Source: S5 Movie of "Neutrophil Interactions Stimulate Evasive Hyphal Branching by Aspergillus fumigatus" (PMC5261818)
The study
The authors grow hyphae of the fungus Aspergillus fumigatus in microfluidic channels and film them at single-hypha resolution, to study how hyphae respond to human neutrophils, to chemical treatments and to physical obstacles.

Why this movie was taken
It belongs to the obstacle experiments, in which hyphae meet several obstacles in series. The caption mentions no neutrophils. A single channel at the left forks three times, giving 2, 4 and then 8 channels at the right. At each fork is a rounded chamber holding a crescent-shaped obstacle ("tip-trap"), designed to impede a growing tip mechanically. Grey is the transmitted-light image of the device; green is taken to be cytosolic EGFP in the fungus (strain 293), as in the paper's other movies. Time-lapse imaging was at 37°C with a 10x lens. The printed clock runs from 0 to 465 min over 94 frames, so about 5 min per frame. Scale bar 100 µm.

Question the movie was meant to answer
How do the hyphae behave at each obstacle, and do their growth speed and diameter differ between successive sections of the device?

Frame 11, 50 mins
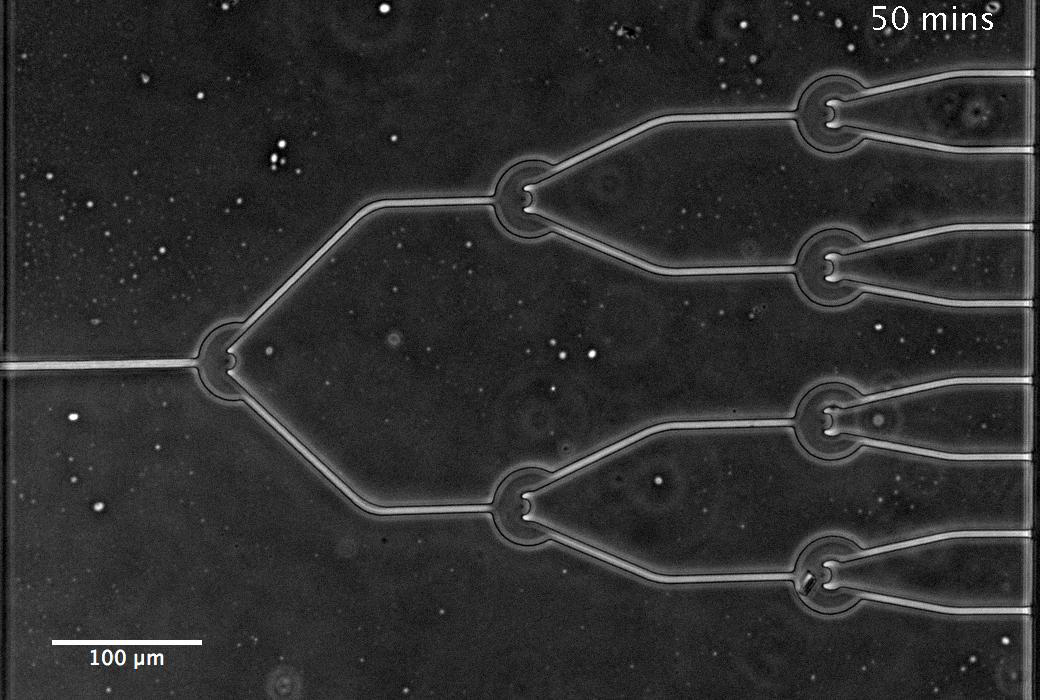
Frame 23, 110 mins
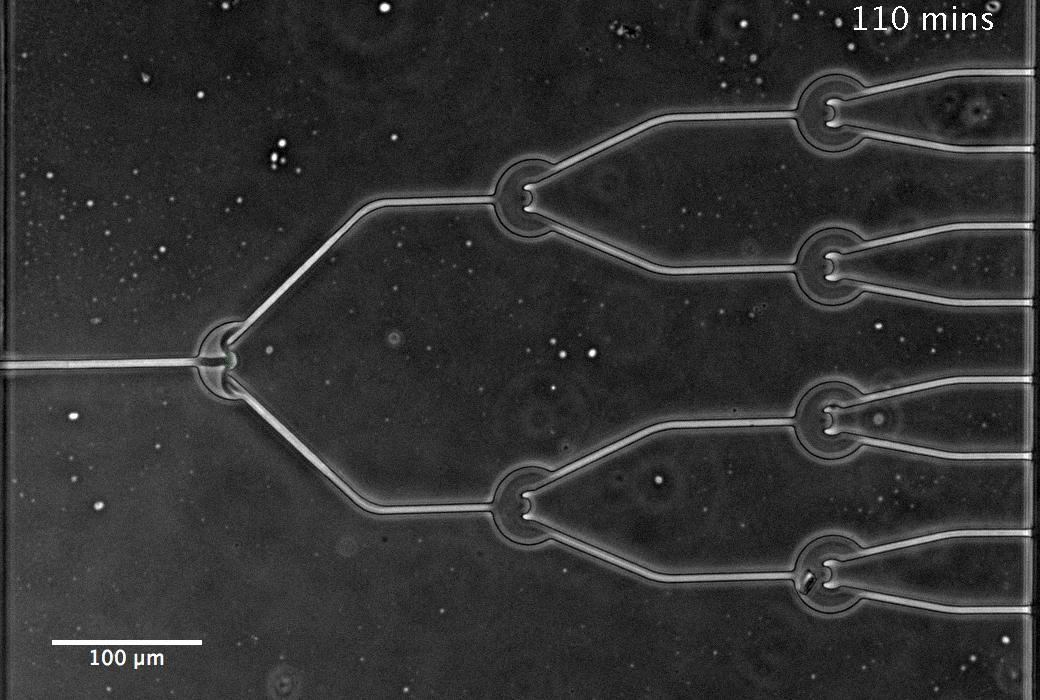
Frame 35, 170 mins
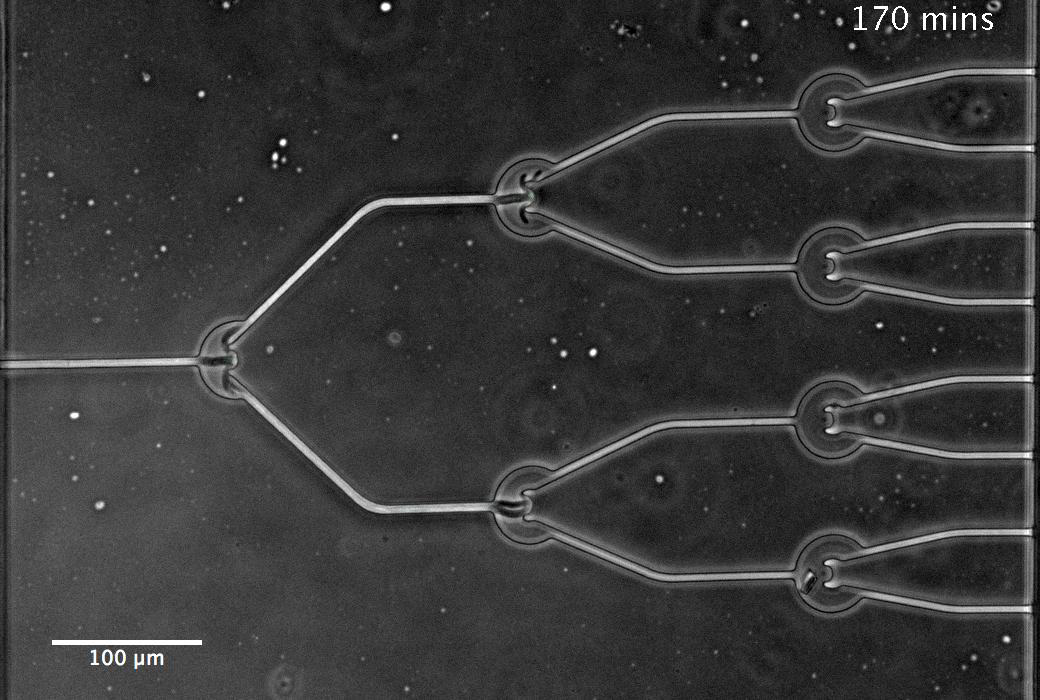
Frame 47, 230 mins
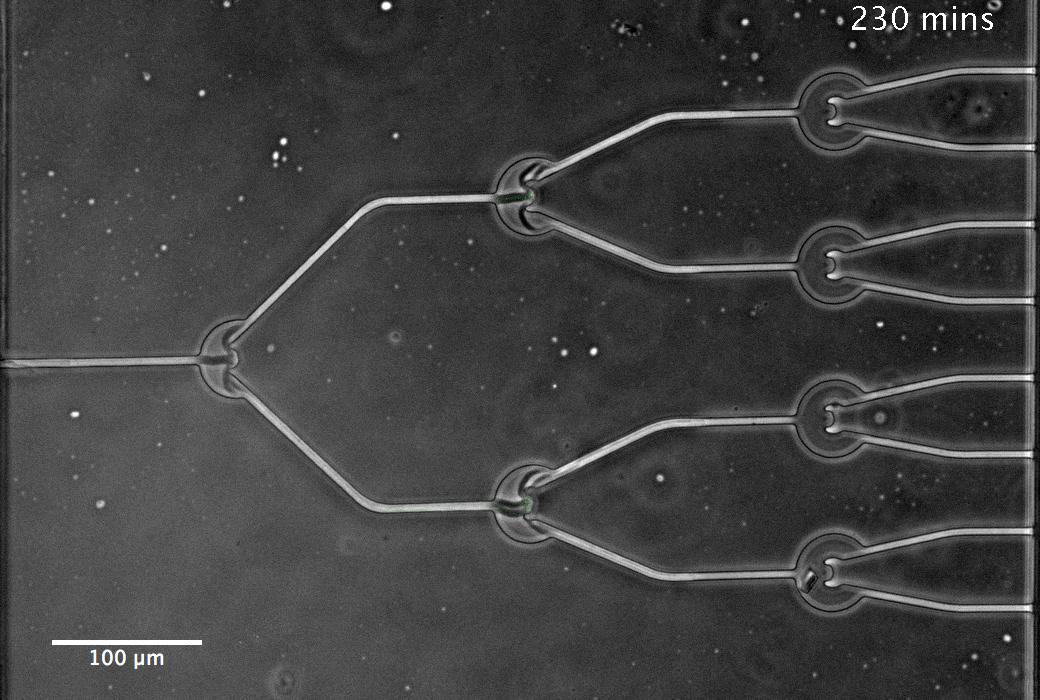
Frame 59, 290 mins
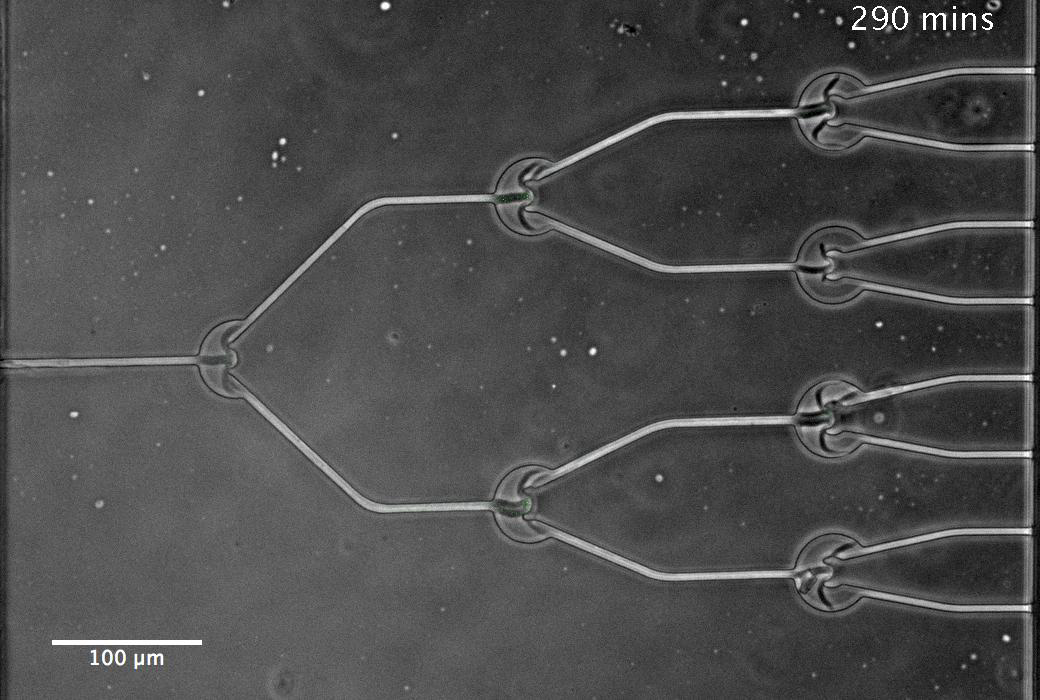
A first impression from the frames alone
Branching occurs only at crescents, at a repeatable 10-20 min delay after contact, although hyphae arrive at different times. Each arriving tip stops in the crescent's cup and two-sided growth follows within about 10-20 min. The uppermost third trap responds before its later-arriving neighbour. I see no side branch in any straight channel. Because the traps are roughly evenly spaced along the path, a fixed branching distance could mimic this. The arrival-locked timing and the absence of branches elsewhere favour a local mechanical trigger. Contact-driven loss of apical polarity is known in Neurospora; the trigger here is inferred.

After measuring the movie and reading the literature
Blocked fungal tips branch soon after contact
At all seven cup-shaped traps in this movie a mould filament stopped and new growth came out 10-20 minutes later, as the source paper already reports; in four of the eight cases counted over two movies where a single filament met a trap, three strands rather than two seemed to leave.

Each hypha that reaches a crescent stops in its cup, and new growth appears beside it 10-20 min later, at 7 of 7 traps, with contact spread over frames 13-56 (order checked). Sampling is 5 min and growth around the horn uses part of the interval, so the delay is consistent but not sharply fixed.

The stronger wording, branching only at crescents, does not hold as written. At 3 of 7 traps a second tip enters from the straight channel 0-20 min behind the leader. These are exactly the channels into which the previous trap had released two strands; the other three arms carried one (6/6). So later traps sometimes received two hyphae, and two-sided outflow there is weaker evidence of branching, although three strands leave each. Side branches hidden inside the channels cannot be excluded with 10x transmitted light.

The movie alone cannot establish the mechanical trigger. Distance and time between traps are nearly constant, so a fixed branching distance would look alike. S4 helps: 4 of 4 hyphae produced outgrowth 5-20 min after reaching the crescent, while in three empty chambers upstream three showed one clean trace and one was ambiguous. But its crescent always sits in the fourth chamber. The deciding control is the paper's: about 2-3% branching in control chambers against about 81% at crescents (Fig 6C). Cold-stalling also raises branching, which points to arrest of extension rather than touch itself. With those, the interpretation is supported. Two S4 cases limit it: one branch left the shank behind the apex, and one hypha gained strands at a kink by an empty chamber's exit, so contact in general may suffice.

All of this is the source paper's own conclusion, with velocity aligned to contact and stills at 0, 10 and 25 min. In Neurospora, near-orthogonal collisions split the apex after Spitzenkörper collapse within about a minute. Which polarity event happens here is untested.

What remains is small. In 4 of 8 single arrivals over both movies three strands leave instead of two, so '1 to 8 tips' seems to count occupied channels. And tip speed here falls only from about 2.6-3.0 to 1.7-2.4 µm/min, against a tenfold drop in Fig 9Aii, which pools other hyphae; I only flag this. These counts are by eye and from few hyphae.

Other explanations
(1) Fixed branching distance or age: not excluded by S5 alone, and only weakly by S4; made unlikely by the Fig 6C controls. 0.04. 
(2) Several hyphae arriving rather than new branching: contributes at C2 lower, C3c and the later C3a strand (0.8 that it contributes). Not a full account (0.01): at C1, C2 upper, C3b and C3d one arrives and at least two leave; at C3a the lower outgrowth (f55) precedes the second arrival (f57). 
(3) Release from confinement at a chamber mouth, as in Neurospora leaving tight channels (PMC6613077): S4 empty chambers argue against it as main cause, with one ambiguous row. 0.04. 
(4) Doubled strands are an optical edge of one wide hypha: the second ends advance separately, and GFP in S4 shows doubled strands. 0.07.

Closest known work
PMC5261818 (source; passages and Figs 6, 9 opened): same finding, device and controls. Left as new: only the strand count and the per-trap times. 
PMC6613077 (opened, passages), nearest other paper: Neurospora 'hit & split', near-orthogonal collision, Spitzenkörper collapse, two daughters. Same: contact-triggered splitting in PDMS. Differs: species, intracellular markers, about a minute rather than 10-20 min, two daughters, no arrest of extension reported. 
PMC7481688 (opened, passages): Talaromyces pauses associated with branching in straight channels; no traps. 
PMC4371639 (abstract only): Candida tips reorient on contact.

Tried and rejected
Against or weakening my reading: the S4 row with a widened trace in an empty chamber; an S4 branch behind the apex; S4 strands arising at a non-crescent corner; the unidentified inlet feature; debris at C3d. Failed measurements: first crops missed parts of chambers (redone in 14-16); threshold tip tracking gave nonsense speeds (replaced by a check, where o7 and o8 remain unusable); dark-pixel counts give order but soft onsets. Green in S5 is too weak to follow hyphae. Not run for lack of calls: blinded recount, S1-S3. Searches for splits into more than two tips found nothing closer, which is not proof of absence.

